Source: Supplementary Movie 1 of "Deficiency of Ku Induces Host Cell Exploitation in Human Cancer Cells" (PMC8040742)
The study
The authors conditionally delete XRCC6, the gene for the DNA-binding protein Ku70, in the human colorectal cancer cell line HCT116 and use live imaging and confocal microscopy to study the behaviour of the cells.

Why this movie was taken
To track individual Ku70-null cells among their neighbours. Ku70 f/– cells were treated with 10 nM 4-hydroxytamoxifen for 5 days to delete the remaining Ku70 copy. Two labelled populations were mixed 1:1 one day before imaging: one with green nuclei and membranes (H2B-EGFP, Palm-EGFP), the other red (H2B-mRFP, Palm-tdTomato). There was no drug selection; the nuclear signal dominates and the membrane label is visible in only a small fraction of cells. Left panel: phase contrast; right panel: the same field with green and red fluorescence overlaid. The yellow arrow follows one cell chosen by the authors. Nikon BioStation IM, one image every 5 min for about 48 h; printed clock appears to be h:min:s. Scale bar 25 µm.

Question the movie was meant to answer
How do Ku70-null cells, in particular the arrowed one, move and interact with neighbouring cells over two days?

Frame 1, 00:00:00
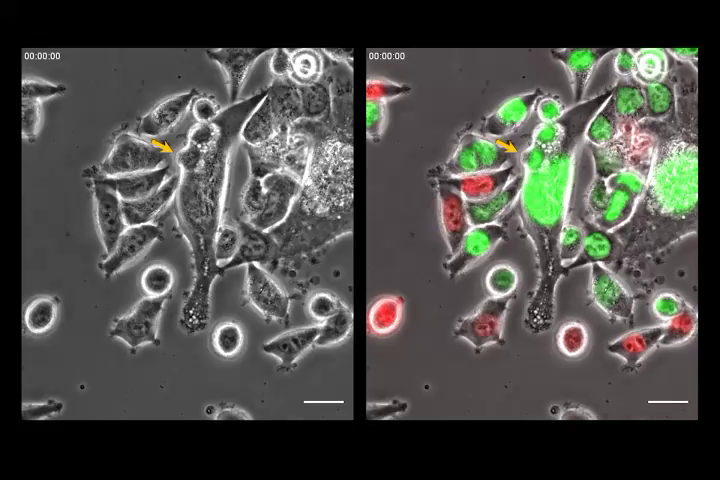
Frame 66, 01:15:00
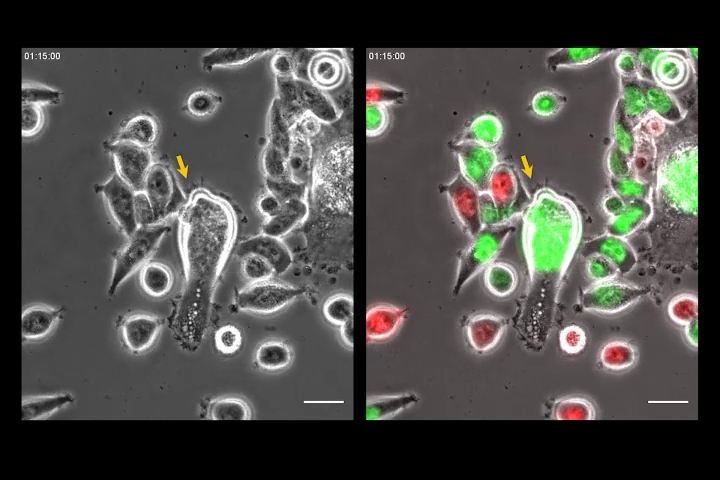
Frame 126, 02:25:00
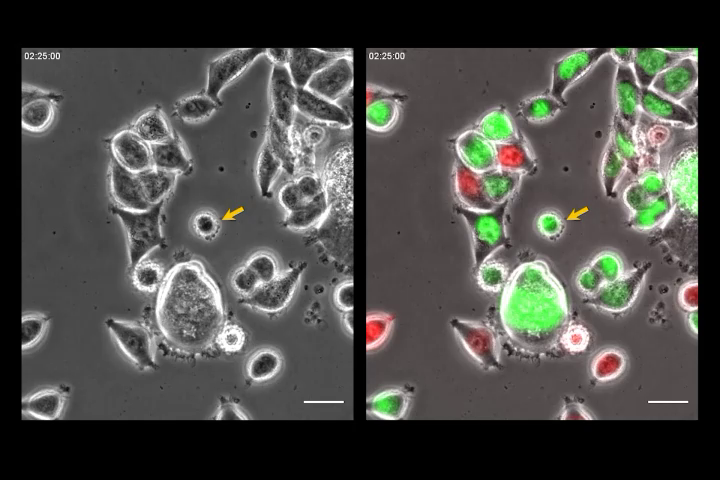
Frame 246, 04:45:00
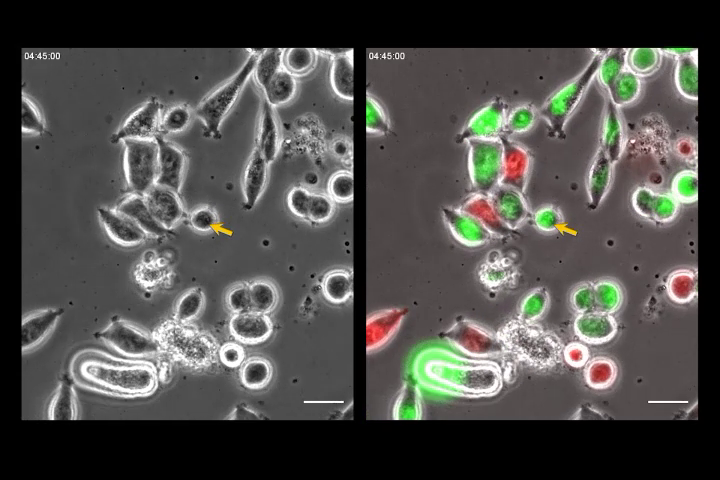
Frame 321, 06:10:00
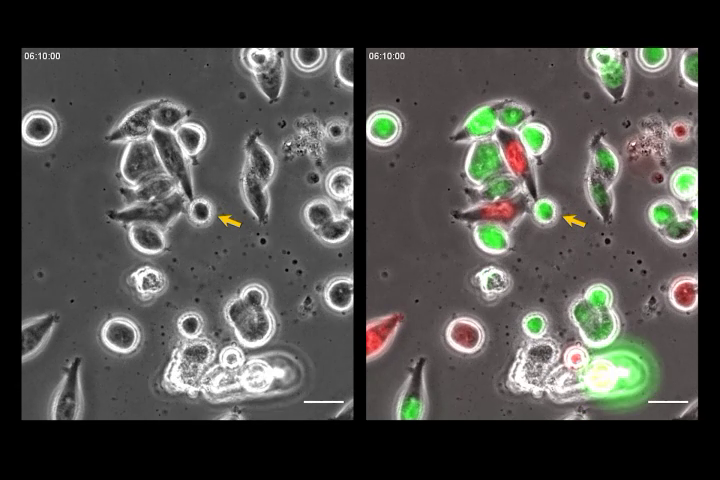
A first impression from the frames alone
A giant cell parts from two small nucleated cells before it dies. Frames: two small EGFP bodies sit in the giant's rear. One is free by 02:10 and the other by 03:35, and the giant breaks down by 04:20. Both released cells survive for many hours and later make invasion-like contacts. Known: polyploid cancer cells have been reported to bud small viable cells, and entotic cells can escape hosts. Inference: either the giant was already carrying inner cells, or it produced them. The second option would be a survival route for damaged polyploid cells. Simple uncovering remains possible because everything shares one label.

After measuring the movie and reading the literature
Two small cells leave a dying giant cell
Two small nucleated cells travel with one giant cancer cell as it draws back, are left in place one after the other before it breaks down, and live on for hours, an event the authors themselves describe and picture.

The event is real, and it is the authors' own. At the first frame one green giant cell holds two small green bodies at its upper end, each with its own rounded outline. The first emerges from 01:30 and is clear by about 02:05; the second is free by 03:35; the giant breaks down by 04:05-04:20. The first reader's times are right. The Movie 1 caption and Supplementary Figure S1A and C report both exits at the same times.

Two questions cannot be answered from this file. Whether the small cells were enclosed by the giant or stuck to it needs depth slices. Whether the giant made them needs earlier footage or separate colours.

Tracking adds a modest point. Both small cells travelled with the giant, by about 42 and 103 µm, and then stopped, holding position to within about 2 µm and 1 µm while the giant moved on at 20-22 µm per hour. So in 2 of 2 cells the giant left the small cell, rather than the small cell moving out over the dish. Against this, the bodies blur beneath the thick giant and the second track has gaps, so the carried distances rest on a probable match. Bulges in the giant's edge and a neighbour's protrusion at the first exit also leave room for active exit or pulling.

In Movie 2 one giant jumps about 68 µm while its small companion stays within roughly 8 µm. Earlier carriage could not be measured there. Four other movies showed no release in the frames sampled. That is three small cells and two giants in all, with no Ku70-positive control, so nothing can be said about Ku70 as a cause.

Confocal Figure 1C shows a nucleus lying in a space within a giant of the other colour, so engulfment does happen in this system, though in other cells. I favour pre-existing cells, carried and then left behind, at about 0.65.

The first cell is separate to about 15-17 h; after that it overlaps a host of its own colour, and its later identity rests on the authors' tracking. The second is alone to about 20 h, then indistinguishable from a green neighbour for about ten hours. Invasion, overlap and close packing cannot be told apart.

Budding from irradiated HCT116 giants, neosis and escape of entotic cells are already reported. A survival route for the damaged giant is not shown.

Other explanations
1. Uncovering of immobile neighbours: about 0.05. Against: carriage over 42 and 103 µm, though this relies on the body matching.

2. Active exit or budding out of the host, the authors' wording: about 0.2. For: bulging at both sites; in Movie 2 the small cell protrudes beside the giant just before separation. Against: 0 of 2 released cells moved outward over the dish at release; the giant moved. Force cannot be read from position, so this is not excluded.

3. The giant produced them (neosis or budding division): about 0.1. For: same colour; HCT116 giants bud progeny after irradiation. Against: both already separate-looking at frame 1, which does not exclude an earlier birth.

4. Artefact: below 0.01.

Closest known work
Nearest: PMC8040742, the source (opened): same event, cells and times. Left as new: only the measured carry-and-stop pattern (2 cells) and the unarrowed second cell's later pairing (1 cell).

PMC12904004 (opened in passages): time-lapse of irradiated HCT116 giants budding progeny that form colonies; same line, different trigger, progeny proliferate.

PMC8334289 (opened in passages): irradiation giants yield small cells (neosis), with single-cell cloning, a control missing here.

PMC7563411 (opened in passages): entotic inner cells can remain viable and leave the outer cell; general.

PMC5505699 and PMC6076230: abstracts only.

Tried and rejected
Stage drift: rejected. Uncovering of immobile cells: made unlikely by carriage. Loss of nuclear material from the giant: not usable, as the overlay is saturated, the bodies touch the mass and focus changes. Blur as a guide to depth: not decisive. Movie 2 check: the small cell could not be segmented from the giant before frame 197, so its earlier carriage was not measured. One literature search gave nothing relevant.

